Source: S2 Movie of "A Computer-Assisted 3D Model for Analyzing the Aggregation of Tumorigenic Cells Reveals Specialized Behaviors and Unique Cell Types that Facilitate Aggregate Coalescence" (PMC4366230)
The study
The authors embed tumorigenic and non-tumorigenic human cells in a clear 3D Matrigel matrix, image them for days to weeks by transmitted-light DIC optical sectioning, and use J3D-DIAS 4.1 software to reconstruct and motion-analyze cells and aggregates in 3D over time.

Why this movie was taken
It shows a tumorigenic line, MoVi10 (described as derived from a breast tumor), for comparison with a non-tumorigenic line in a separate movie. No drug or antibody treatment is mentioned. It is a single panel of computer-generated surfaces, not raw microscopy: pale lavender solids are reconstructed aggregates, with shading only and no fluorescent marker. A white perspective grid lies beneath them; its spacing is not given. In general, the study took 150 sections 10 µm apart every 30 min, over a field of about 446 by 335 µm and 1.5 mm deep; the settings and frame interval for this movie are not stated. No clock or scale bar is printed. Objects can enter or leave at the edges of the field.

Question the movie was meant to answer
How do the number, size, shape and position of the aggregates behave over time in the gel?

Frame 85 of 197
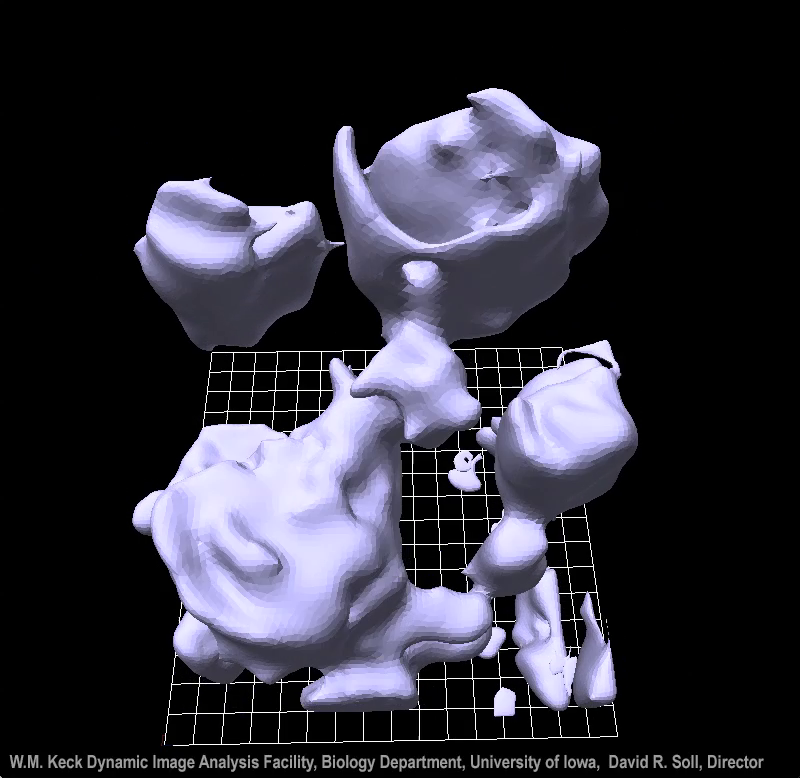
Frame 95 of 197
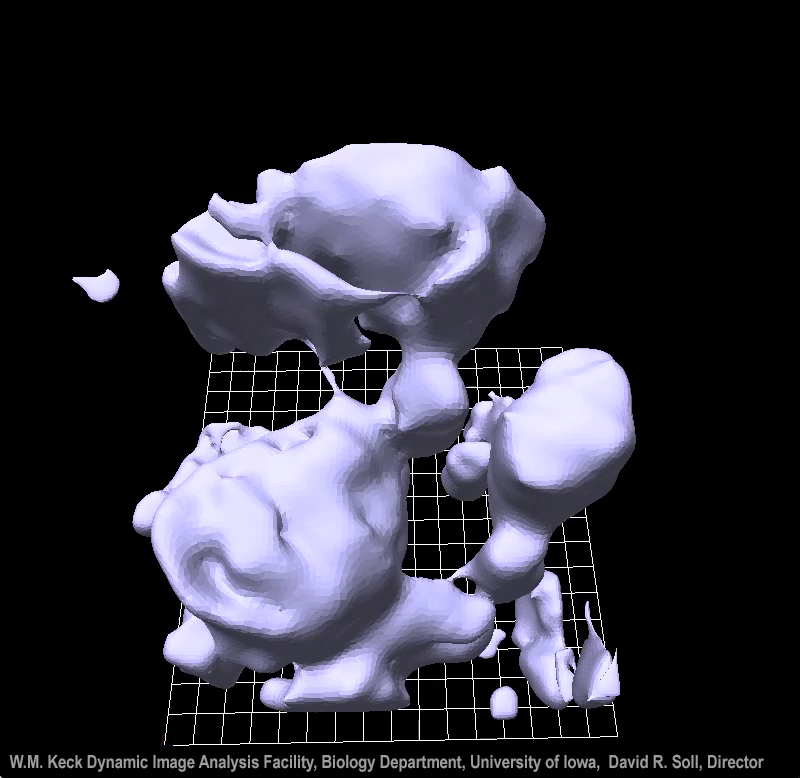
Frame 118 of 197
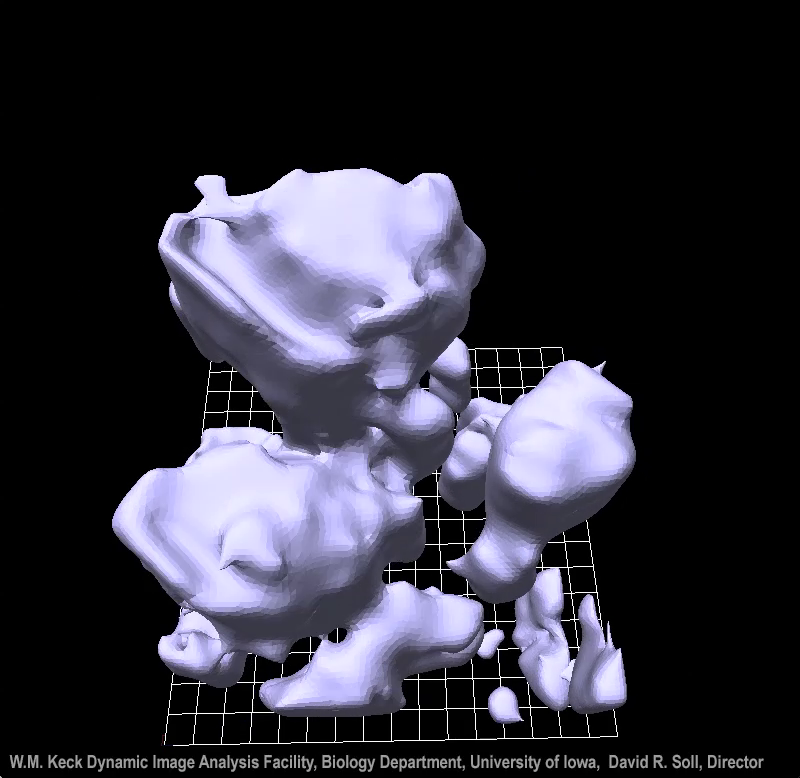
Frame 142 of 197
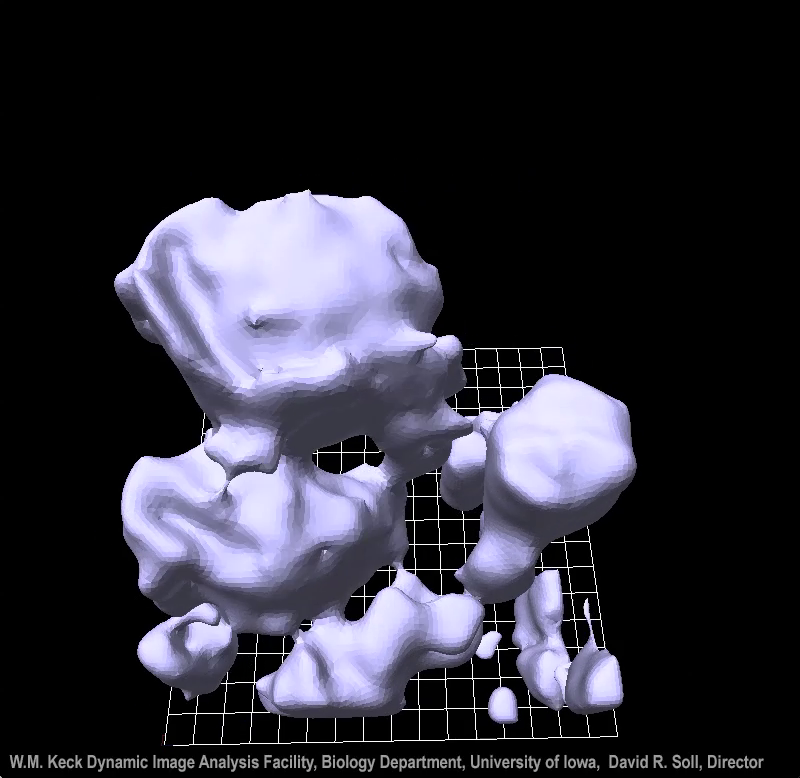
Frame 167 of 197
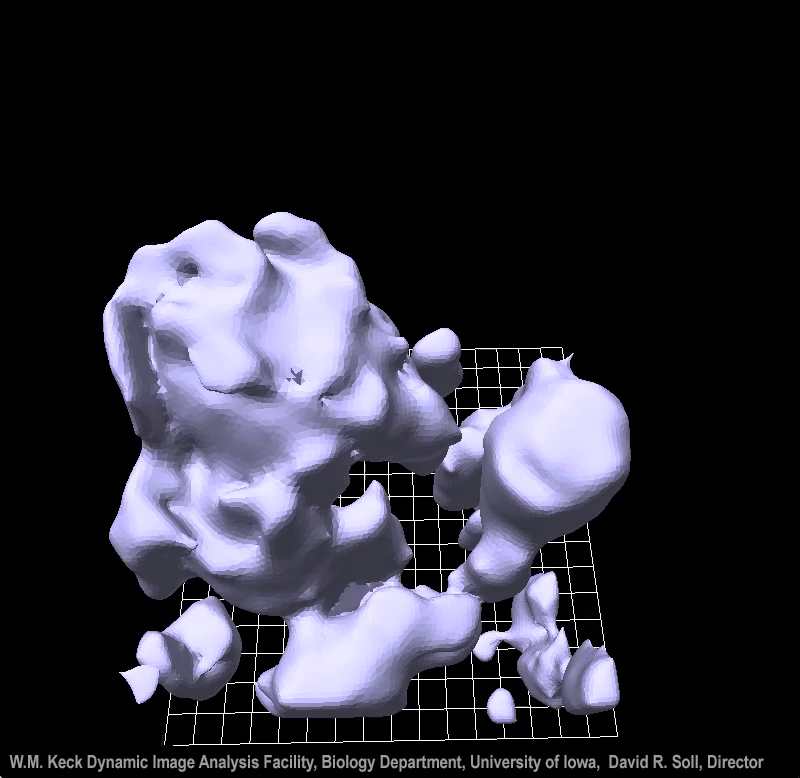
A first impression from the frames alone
Joining from above may pull the dominant mass off its own base, so fusion at one end is accompanied by fission at the other. Seen: as the trunk to the upper tissue thickens, the dominant mass flattens, its underside rises and the foot and arm are left low as a nearly separate body, clearest at frames 141 to 152. The foot barely moves, so it behaves as if anchored. Broad rejoining follows only after the upper tissue has settled onto the dominant mass. Inference: load passes through the whole tissue and the weakest neck yields. This makes aggregate number non-monotonic and lets one neck serve as a natural tension gauge.

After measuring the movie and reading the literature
Fusing tumour clump nearly leaves its foot behind
In one computer-reconstructed movie, one large clump of breast-tumour-line cells draws back from tissue at its foot, nearly separating and later rejoining, while it fuses with tissue above; whether the upper tissue pulls it off is untested.

The tests that would show pulling cannot be run on this movie, and the one natural substitute came out against it. What is seen is one event, in one mass, in one movie: a large aggregate of the tumorigenic line MoVi10 draws away from tissue at its foot while it fuses with tissue above.

The lower edge of its surface stays near y=700 early on, reaches 657 at frame 138 and 616 at 156, and comes back down after about frame 180. The unbroken width joining it to foot and arm falls from about 100 columns to 15 and 13 at frames 144 and 150, and returns to 105-109 by 184-188. It never measures zero, so this is near-separation, not fission. Four usable aggregates of seven measured in the non-tumorigenic control shift 8.5-15 px over the same number of frames, against 71.5 px here.

Several parts of the story need changing. The foot is not the mass's own base: it begins as a separate piece and joins by about frame 8. The first trunk above parts at frames 121-128, and another forms further left from about 130. The mass is not hoisted: on its right, the top comes down while the underside goes up. The withdrawal is under way before frame 107.

Does the upper tissue pull the mass off its foot? For it, the fastest rise (about 2 to 3.6 px per frame, frames 138-146) coincides with broadening of the second bridge, and the neck is mostly wider between the two trunks. Against it, when the first trunk parted the underside did not fall back. On one set of columns it only then began to rise steadily, and on the other it kept rising. Neck readings of 76 and 50 at frames 126 and 128 also spoil a clean release. Shortening and redistribution of the tissue fits somewhat better, but is inferred; slow viscous recovery could hide a release.

The images are smoothed surfaces around pixels judged sharp and textured. The upper tissue slides over the mass at this time and could degrade contrast beneath it (inference). Thin joins flicker here and in the control. The foot's flat lower face suggests clipping, so its stillness is weak evidence of anchoring (inference).

I found no report of far-end separation in the parts of the paper read; its count plot is for another line and only steps down. The nearest opened case is a melanoma bridge that formed and then separated under antibody. Raw sections through the neck at frames 118-154 would decide.

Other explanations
A. Tension from above peels the mass off its foot (the reader's claim), about 25%; 1 of 1 event, mechanism untested.
AGAINST: when the first trunk parted (121-130) the underside did not fall back. At x 225-252 it went from sinking slightly (+0.42 px/frame, frames 110-121) to rising (-0.92); at x 255-300 it kept rising (-1.13 to -0.84). The right top goes down. While an upper connection existed at 85-110 the underside hardly moved (+0.23 and -0.22).
FOR: the fastest rise (-3.57 and -1.95 px/frame at 138-146, against -1.10 and -0.18 at 130-138) coincides with broadening of the second bridge. The neck is thin before the first trunk parts, mostly wider at 124-134 and thin after the second bridge, but readings of 76 and 50 at 126 and 128 make this recovery untidy. Cables that contract and move aggregates are described in the source paper for other lines.

B. Reconstruction or imaging effect, about 25%.
FOR: C-BBOD keeps only locally textured, in-focus pixels and then smooths. The upper tissue slides over the mass at this time and could degrade deep contrast (inference). Neck width flickers (39 to 90 over 122-124; 15, 41, 25 at 144-148). Thin surfaces join and part in the control; silhouette object count goes both ways in both movies (main 47 rises, 58 falls; S1 35 and 30).
AGAINST: the retraction is smooth over about 100 frames, recovers, and exceeds the 4 usable control aggregates.

C. Clipping at the edge of the analysed volume, or gel shrinkage, or other, about 10%. Flat lower faces of foot and mass suggest clipping (inference); this weakens 'anchored foot' and hides the true onset but cannot open the neck. Non-uniform gel shrinkage is described by the authors for MCF-10A, but small neighbouring pieces look still here.

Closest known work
Nearest opened: PMC5338862 (passages only), melanoma in Matrigel, same group. Bridges contract and draw aggregates together; under antibody H4C4 one bridge formed but the cells separated at 52 h. Same: a join can fail. Left as new: here, untreated, an older join at the opposite end of a coalescing mass thins nearly to nothing and then rejoins, n = 1.
PMC4366230 (source, opened): contracting cables draw smaller aggregates into larger ones; no separation at the far end found.
PMC6590889 (opened, word search only): fibroblasts accelerate coalescence; no fission in returned passages.
Abstract openings only: PMC7387529 (spheroid fusion beyond liquid drops), PMC6514079 (chicken organoids migrate and fuse in Matrigel), PMC8115695 (branch tension remodels collagen).

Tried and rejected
A silhouette min-cut for trunk and neck saturated at its seed widths (141 and 174 px) and is not relied on; projection overlap inflates it. A whole-silhouette object count gave no usable test of non-monotonic aggregate number, because it rises and falls in both movies, so that part of the claim is unsupported. The black area between mass and foot opens at about 110-122, closes in part, and reopens at 138-184, but confounds underside rise with foot shape and occlusion. Duplicate or spliced frames: no duplicates found. The right top-of-mass measure is valid only from about frame 124. Raw sections and 3D meshes are not available.

